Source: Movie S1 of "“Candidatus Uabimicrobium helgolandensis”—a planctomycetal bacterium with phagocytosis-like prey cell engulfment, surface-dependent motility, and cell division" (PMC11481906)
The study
The authors examine the morphology and behaviour of "Candidatus Uabimicrobium amorphum" (strain SRT547, culture JCM 39082), a bacterium of the phylum Planctomycetota with unusually large cells, compare it under the microscope with two similar-sized amoebae, and use what they learn to look for related bacteria in seawater.

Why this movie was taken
It is part of the basic description of live "Ca. U. amorphum". The large cells are "Ca. U. amorphum"; the small cells are other bacteria kept in the same culture (the paper names Alteromonas macleodii as the added species). No mutant, drug or fluorescent marker is mentioned for this movie. It is a single panel that looks like phase contrast (inferred from the bright halos); the blue tint is not a marker. The printed clock, read as h:min:s, runs from 00:00:00 to 00:17:40; with 107 frames this is about 10 s per frame. Scale bar 2 µm.

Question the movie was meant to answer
How do the large cells behave over time, and what, if anything, happens between them and the small bacteria near or touching them?

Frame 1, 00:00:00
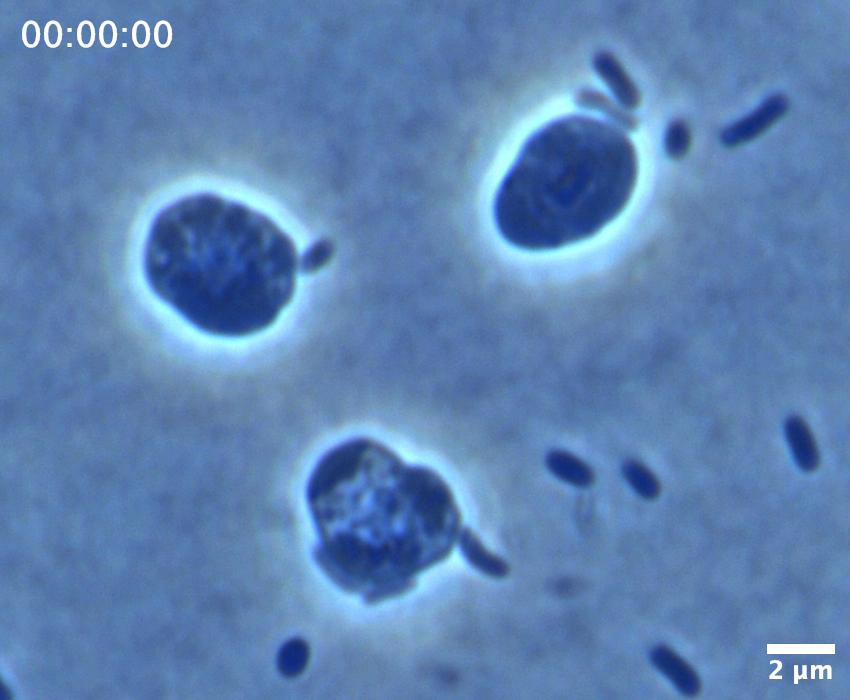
This is a predator-prey culture made entirely of bacteria. "Ca. U. amorphum" is a planctomycete whose cells, here about 3.3-4.8 µm across, dwarf the 1-2.6 µm rods around them, which are probably *Alteromonas macleodii*. Earlier work showed that it glides over surfaces, changes shape and engulfs whole bacteria: its surface folds inward around the prey and forms a phagosome-like vacuole where digestion is thought to occur; an actin-like protein is a proposed but unproven driver [PMC6906331]. The movie can test whether contact leads to uptake, how long that takes, and whether the predator pursues prey or simply meets it.

At the start, the three large cells differ in state. The smooth oval has rods close to its margin and holds a dense, prey-sized body in a faint ring, perhaps an earlier meal. Another cell is rounded and mottled. The third is lobed, with a pale, granular interior between dense peripheral masses, which could reflect vacuoles, a flattened region, or damage. The rounded and lobed cells each have a small bacterium touching their edge by one pole. The lobed cell also has two pale, flat, sharp-ended bodies lying lengthwise along its lower flank and lower end, either adhering bacteria or thin envelope flaps. The frame shows contact, perhaps attachment, but not engulfment.

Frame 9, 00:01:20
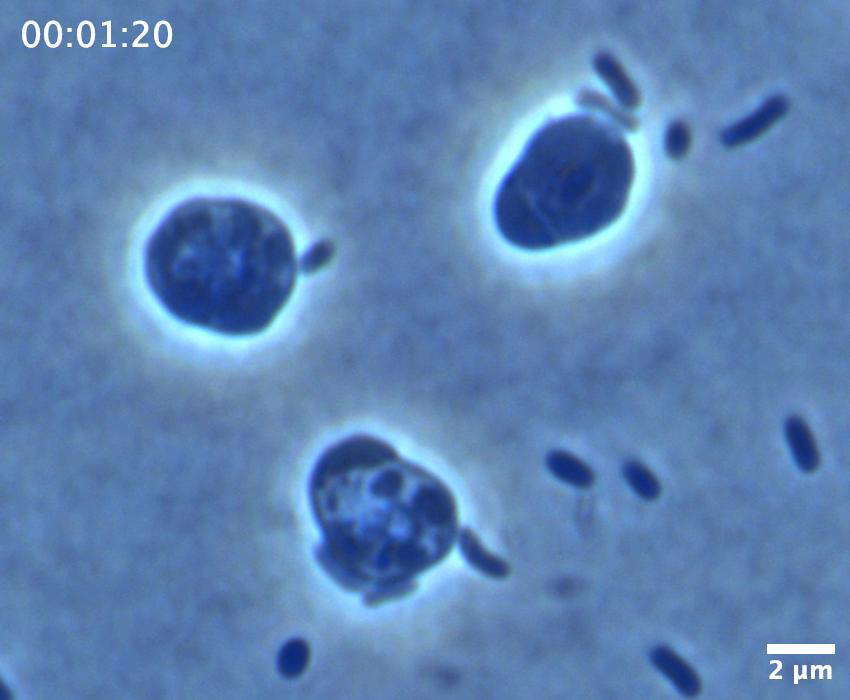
The predators are remodelling themselves in place, without yet taking in prey. In the lobed cell, the dense material redistributes within tens of seconds: the notch between its upper lobes fills out, and a dense rounded body becomes distinct within the pale interior while a dense cap persists. Such coordinated change makes a dead or damaged cell less likely. The dense body could be a vacuole's contents, or a cytoplasmic fold seen end-on; it cannot be called a meal, because no prey was seen entering.

The smooth oval develops a crease that sets off one end as a lobe, probably through local contraction or infolding of its flexible envelope. The mottled cell rounds slightly as its internal texture shifts. The force generator is not visible.

Both touching bacteria stay outside, in unchanged positions. Since the free rods are equally still, immobility alone does not show that the predators are holding them. So far, shape change proceeds without gliding or pursuit.

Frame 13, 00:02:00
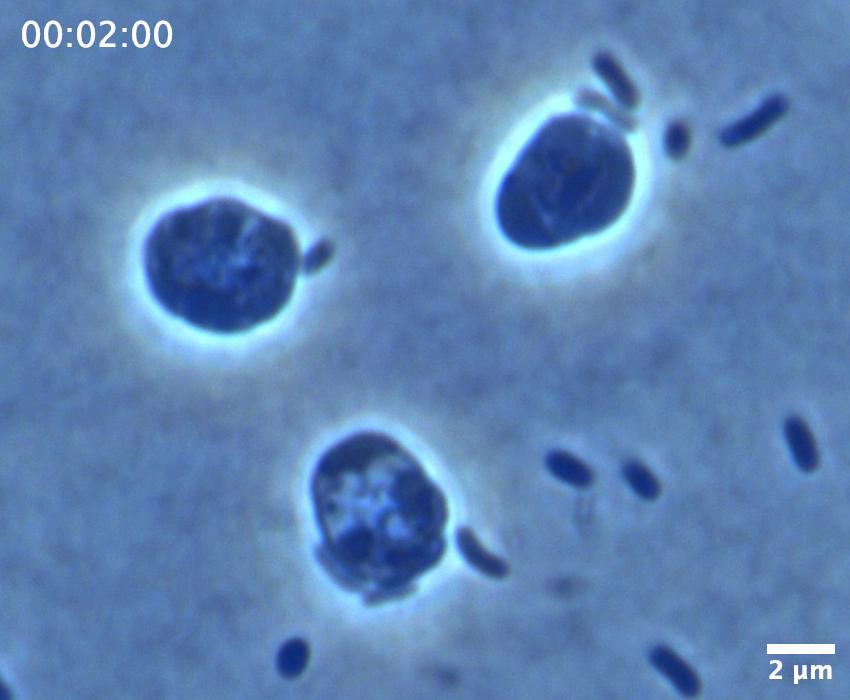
The lobed predator keeps reshuffling its contents, and its margin draws back from the bacterium it was touching. The dense body seen earlier loses its separate identity within about 20 s: a dense arc appears on the prey-facing side, then becomes a thicker peripheral band. Such rapid reshaping fits cytoplasm or a moving fold better than a prey-filled vacuole, which should stay compact, though a shift out of focus is possible. The cap persists as the groove beside it smooths out.

By 2:00, a narrow gap of a few tenths of a micrometre separates this predator from its rod. The rod did not follow the retreating margin, which argues against firm attachment at that contact.

The oval predator's crease softens and its outline fills out, so the infolding was reversible. The mottled cell becomes slightly scalloped, with its bacterium still outside. The envelopes are probably being locally pulled and released, but no uptake or directed travel accompanies this.

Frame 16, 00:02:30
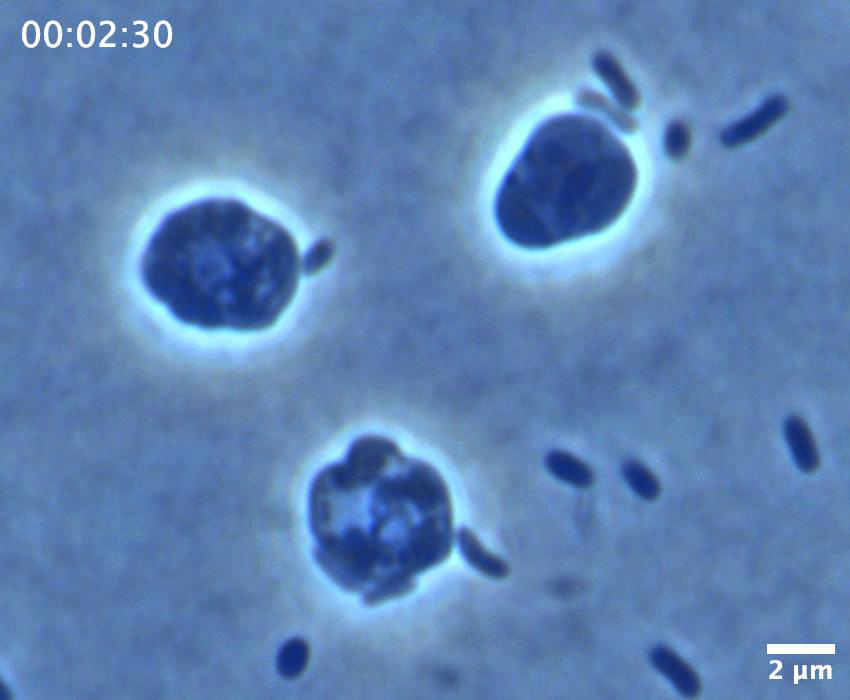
The lobed predator contracts locally while its interior keeps flowing. The dense band on its prey-facing side gathers into one rounded body by 2:10, appears as two by 2:20, and has joined an irregular mass by 2:30. Bodies that separate and rejoin within 10 s look more like cytoplasmic strands or folds crossing the focal plane than fixed, prey-filled vacuoles, supporting the earlier reading. The pale space between them persists and may be a large vacuole or a thin region of the cell.

In the last 10 s, the smooth cap narrows into a knob about 1.5 µm wide, flanked by notches, probably because the envelope tightens around its base. Meanwhile the side margin bulges back to, or almost to, the stationary rod. The earlier retreat was therefore reversible, and the predator's shape change, not prey movement, opens and closes this gap.

The mottled cell grows more scalloped, its bacterium still outside; the oval changes little. Renewed contact has not become engulfment.

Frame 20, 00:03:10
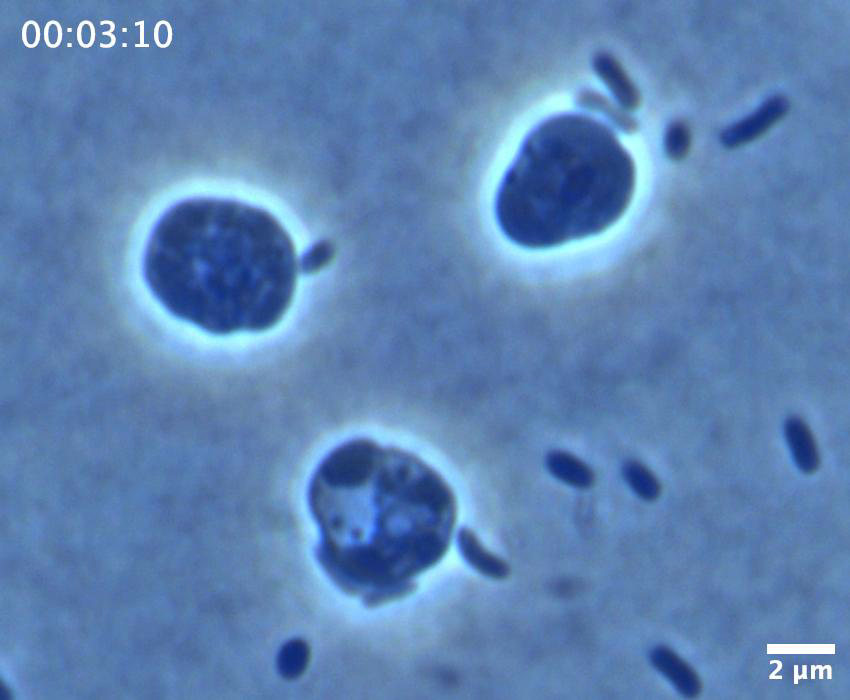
The lobed predator relaxes one constriction and makes another, beside a flat body that lies along its flank. Its knob broadens back into a smooth cap by 2:40, then the margin on the side away from the touching rod folds inward, forming a deep cleft by 2:50 that is still open at 3:00. By 3:10 the pale region has bulged outward and the cleft is much shallower. No bacterium lies inside the cleft, but one lip borders the upper end of the flank body, so I cannot call this infolding prey-free: it could be shifting tension alone or an early move around an adhering bacterium. The flank body itself stays pale and in the same place, as it has since 0:00.

Dense bodies on the prey-facing side keep separating and blending, whereas the cap stays compact with a sharp inner border. Small granules stand out again in the pale region by 3:10, origin unknown.

The mottled cell loses most of its scallops and its interior becomes more finely granular, showing that its puckering was also reversible. The oval changes little, and both pole-on bacteria remain outside.

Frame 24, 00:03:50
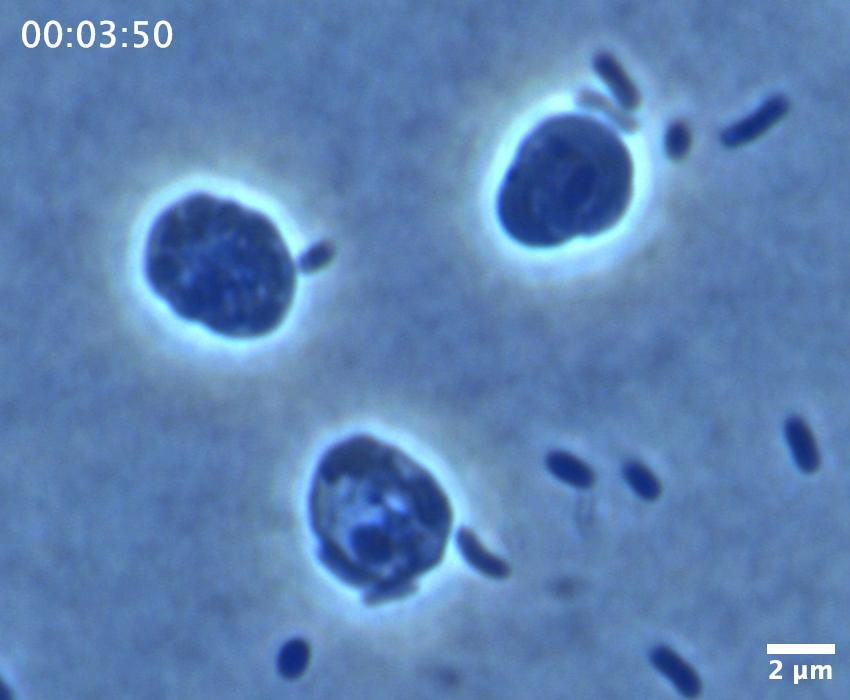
The lobed predator may be taking in a bacterium side-on, along its flank. The flat body lying there had kept its place since 0:00, to within about 0.1 µm, while the cell remodelled around it, as an object stuck to the glass or cell would. From 3:20 it turns as dense as cytoplasm and its outer edge begins to shift inward. By 3:50 it is a dense, curved rod about 2 µm long, flush with the margin and bordered inside by pale space. Envelope and cytoplasm closing over an adhering bacterium would do this, perhaps starting from the cleft that opened at its end at 2:50; a thin envelope flap filling with cytoplasm would look similar.

Elsewhere in this cell, the groove beside the cap deepens at 3:20 and then shallows, and by 3:50 the cap is ragged, so it is probably deformable cytoplasm. A separate rounded body just over 1 µm wide stands out in the interior, either gathered cytoplasm or an earlier meal. The rod touching by its pole has not moved.

The mottled cell elongates slightly and flattens along one side. The oval's crease returns beside its dense, rod-shaped central body, which has kept its size and angle.

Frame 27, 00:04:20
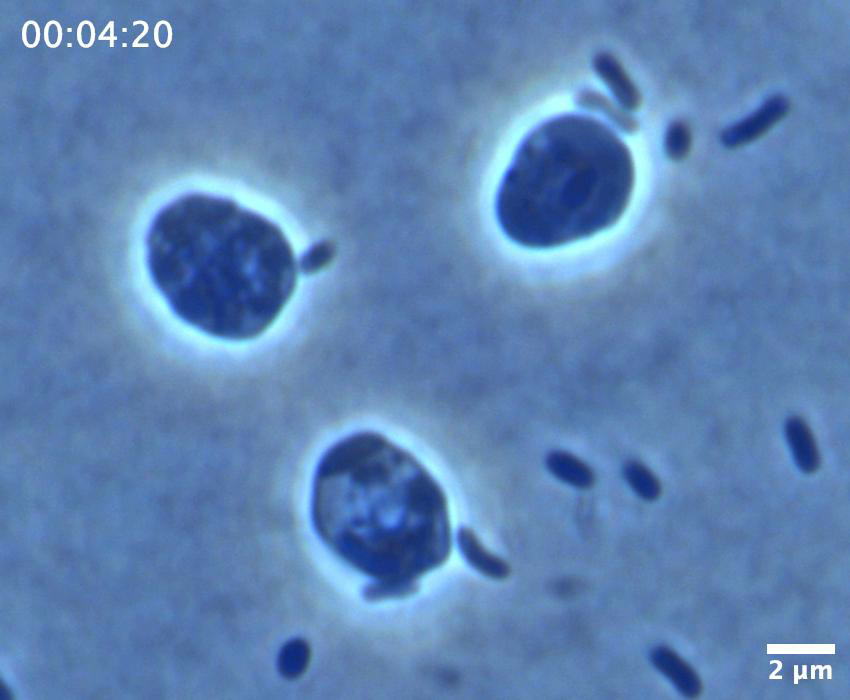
The lobed predator draws the flank rod inside, a probable uptake. At 4:10 the dense rod still lies along the margin; by 4:20 a smooth outline has swept in over it, about 0.6 µm inside the edge at 3:10, and a dense band runs just inside, parallel to the old position. A bacterium merely lying under the cell would be uncovered by this retreat, yet none appears, so it left with the cell. A flap pulled back into the body remains the alternative. From first darkening this took about a minute.

Over the same step the rounded, prey-sized body loses its border and joins the dense mass at the lower end, so the two can no longer be told apart, and fine granules spread into the pale region. A notch beside the cap comes and goes. The second flat body, under the lower end, is still pale and outside; it too has been there since 0:00.

The mottled cell's indented side rounds out as its texture coarsens. The oval loses its marginal crease while its ringed central body persists, so that feature does not depend on the crease. Both pole-on bacteria remain outside.

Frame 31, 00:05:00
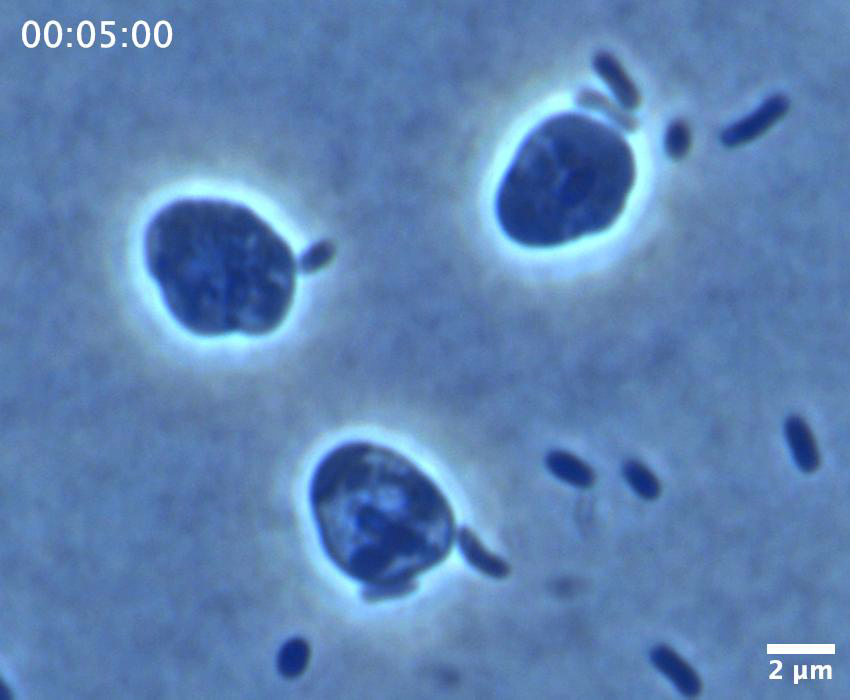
The mottled predator now forms its clearest infolding so far, well away from the bacterium touching it. Its lower margin flattens by 4:50, and within the next 10 s a small cleft appears there, with a thin line running inward between two shallow lobes. This is probably a crease made by local envelope tension. Early division is another possibility, but the earlier reversible puckering makes it less likely. No bacterium lies in the cleft, so this cell can infold without prey.

The formerly lobed predator shortens and rounds, and its side bulges to the edge of the stationary rod, again closing the gap by its own shape change. Inside, dense material forms a blocky mass by 4:40 and separates into an oblong lower body and a longer central one by 5:00. One of them could be the rod drawn in at 4:20, but it was lost among dense cytoplasm, so neither can be assigned. The flat body beneath stays outside.

The oval's dense central body keeps the same rod shape, size and tilt although its ring varies in clarity, so it is a lasting structure, not a shifting fold. No new prey enters any cell.

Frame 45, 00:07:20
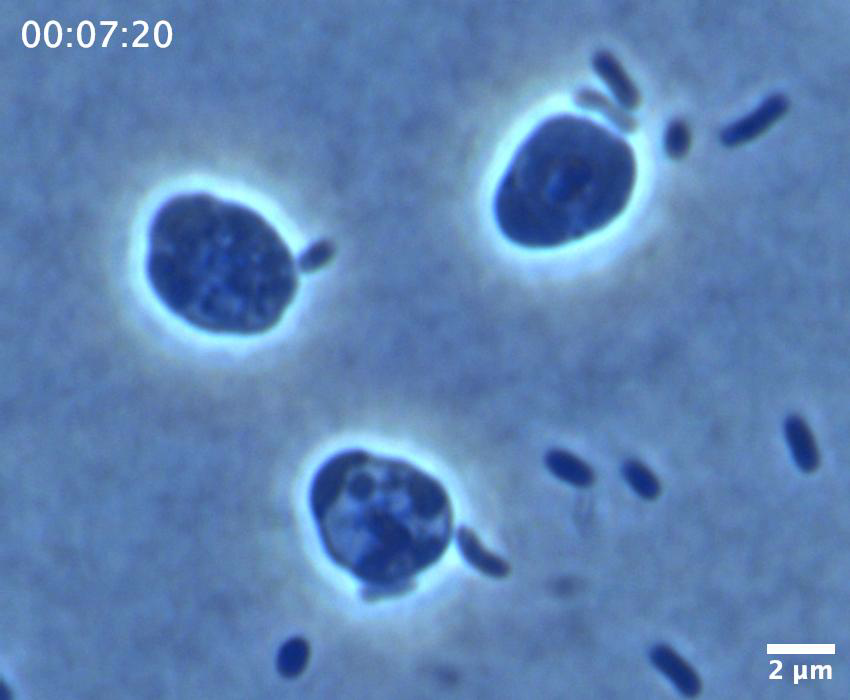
The formerly lobed predator holds a compact, rod-like body that could be the flank bacterium it drew in earlier. From about 5:20 to 6:50 this central body, close to 2 µm long, keeps its shape and tilt, lying much as the flank rod did, with pale space on one side. A strand would probably have reshaped sooner, judging by this cell's other contents. It could not be followed from the flank without a break, however, and later it merges with neighbouring dense material. A round body, roughly 0.8 µm across, also begins to stand out at the inner edge of the dense cap around 6:10 and remains recognisable within a pale surround through 7:20. It may be a vacuole with contents, or a cytoplasmic bud seen end-on.

The mottled cell loses its lower crease by 5:20, indents on another side by 5:50, then relaxes and puckers elsewhere, making early division unlikely and supporting roving envelope tension.

The oval's ringed dense body stays about 1.4 µm by 0.7 µm, as it has been since early in the movie; an earlier meal in a vacuole is plausible. Both pole-on bacteria remain outside, and no predator travels.

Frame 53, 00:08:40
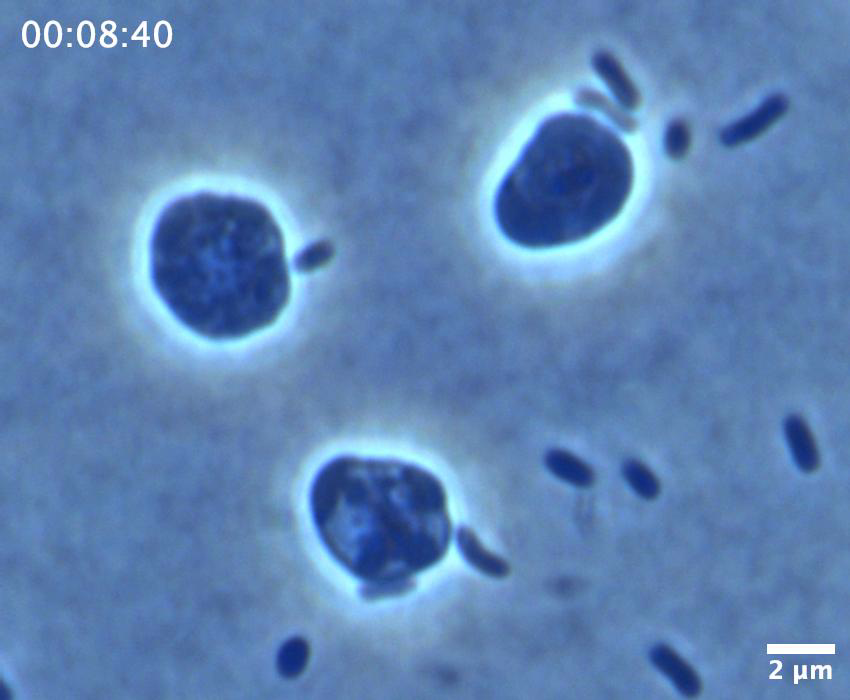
The mottled predator pulls in the end that faces its bacterium, the clearest change yet at that contact. Between 8:10 and 8:30 its pointed margin flattens and retreats by about 0.2 µm, turning the oval into a blunter, rounder cell. The rod's outer pole stays put while its inner pole becomes better exposed, so the predator moved away rather than drawing prey in. The rod is barely touching, if at all, although halo hides the exact boundary. A notch elsewhere on this cell opens by 8:10 and is gone by 8:30, while its coarse pale patches give way to a finer-grained centre, consistent with tension and contents shifting together.

In the formerly lobed cell, the round body merges with the dense cap and remains a bulge on its inner edge, favouring a cytoplasmic bud over the older-meal vacuole I considered.

Inside the oval, the dense rod-shaped body turns by about 25° while keeping its size, even though the cell itself does not turn. A compact object carried by moving cytoplasm, such as an earlier meal in a vacuole, fits this better than a fold of the envelope. No uptake or travel occurs.

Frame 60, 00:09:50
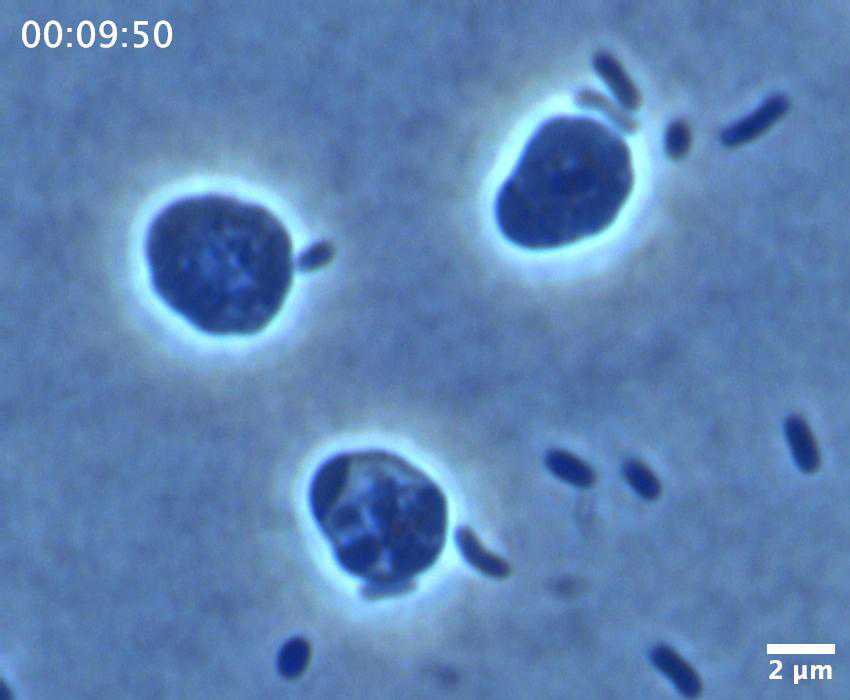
The mottled predator briefly dents inward exactly where it faces its bacterium, then pushes back out to it, still without engulfing. By 8:50 the margin there turns concave, and at 9:00 the hollow is flanked by a pointed lobe. This might be an abortive feeding cup, but the envelope withdrew from the rod rather than wrapping it, the rod stayed put, and the hollow had flattened out by 9:20. By 9:50 the margin bulges back to the rod's inner pole. Local tension and release explains this more simply.

In the formerly lobed cell, pale space expands beside the dense cap, which regains a sharp inner border by 9:50 as the adjoining envelope bulges outward. Rounded dense bodies stand out below it, probably cytoplasm between vacuole-like spaces. The side margin leaves a narrow gap to its stationary rod.

The oval's side notch sharpens around 9:20-9:40, then eases. Its dense rod-shaped body turns further, to within about 15° of lying level with the image's long side, without changing size. It is therefore a discrete object being rotated inside the cell.

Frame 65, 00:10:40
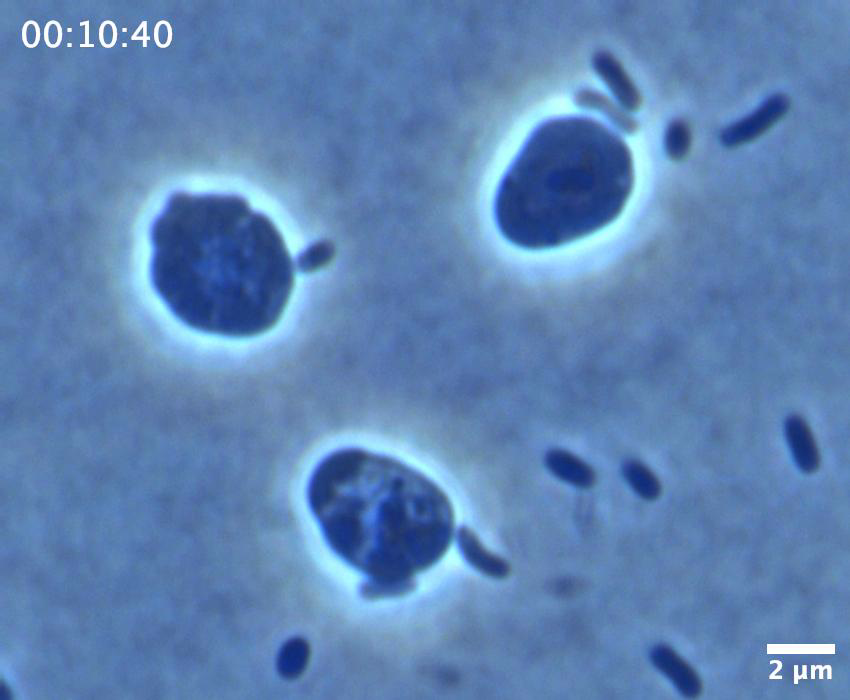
The formerly lobed predator stretches toward its rod and restores contact. Its side margin advances by about 0.2 µm, closing the gap by about 10:10-10:20 and holding there through 10:40. The rod stays still and outside, so the predator again makes the contact, but this bulge could be a by-product of its ongoing shape changes rather than pursuit. As the cell lengthens, the sharp border of its dense cap becomes ragged, granules and strands cross the pale space, and a small ringed body appears on the prey-facing side. Its lower end narrows into a dense neck above the flat body. That body has stayed within about 0.15 µm of its place since 0:00 while the cell above it changed shape, which suits an adhering bacterium better than a mobile envelope flap.

The mottled predator puckers mainly on the side away from its bacterium, forming shallow knobs and notches by 10:30-10:40 while a small lower notch fades. Tension is therefore not focused on the prey contact.

The oval's side notch relaxes, while its dense rod-shaped body keeps its size and goes on turning, so that body does not depend on the notch. No uptake occurs.

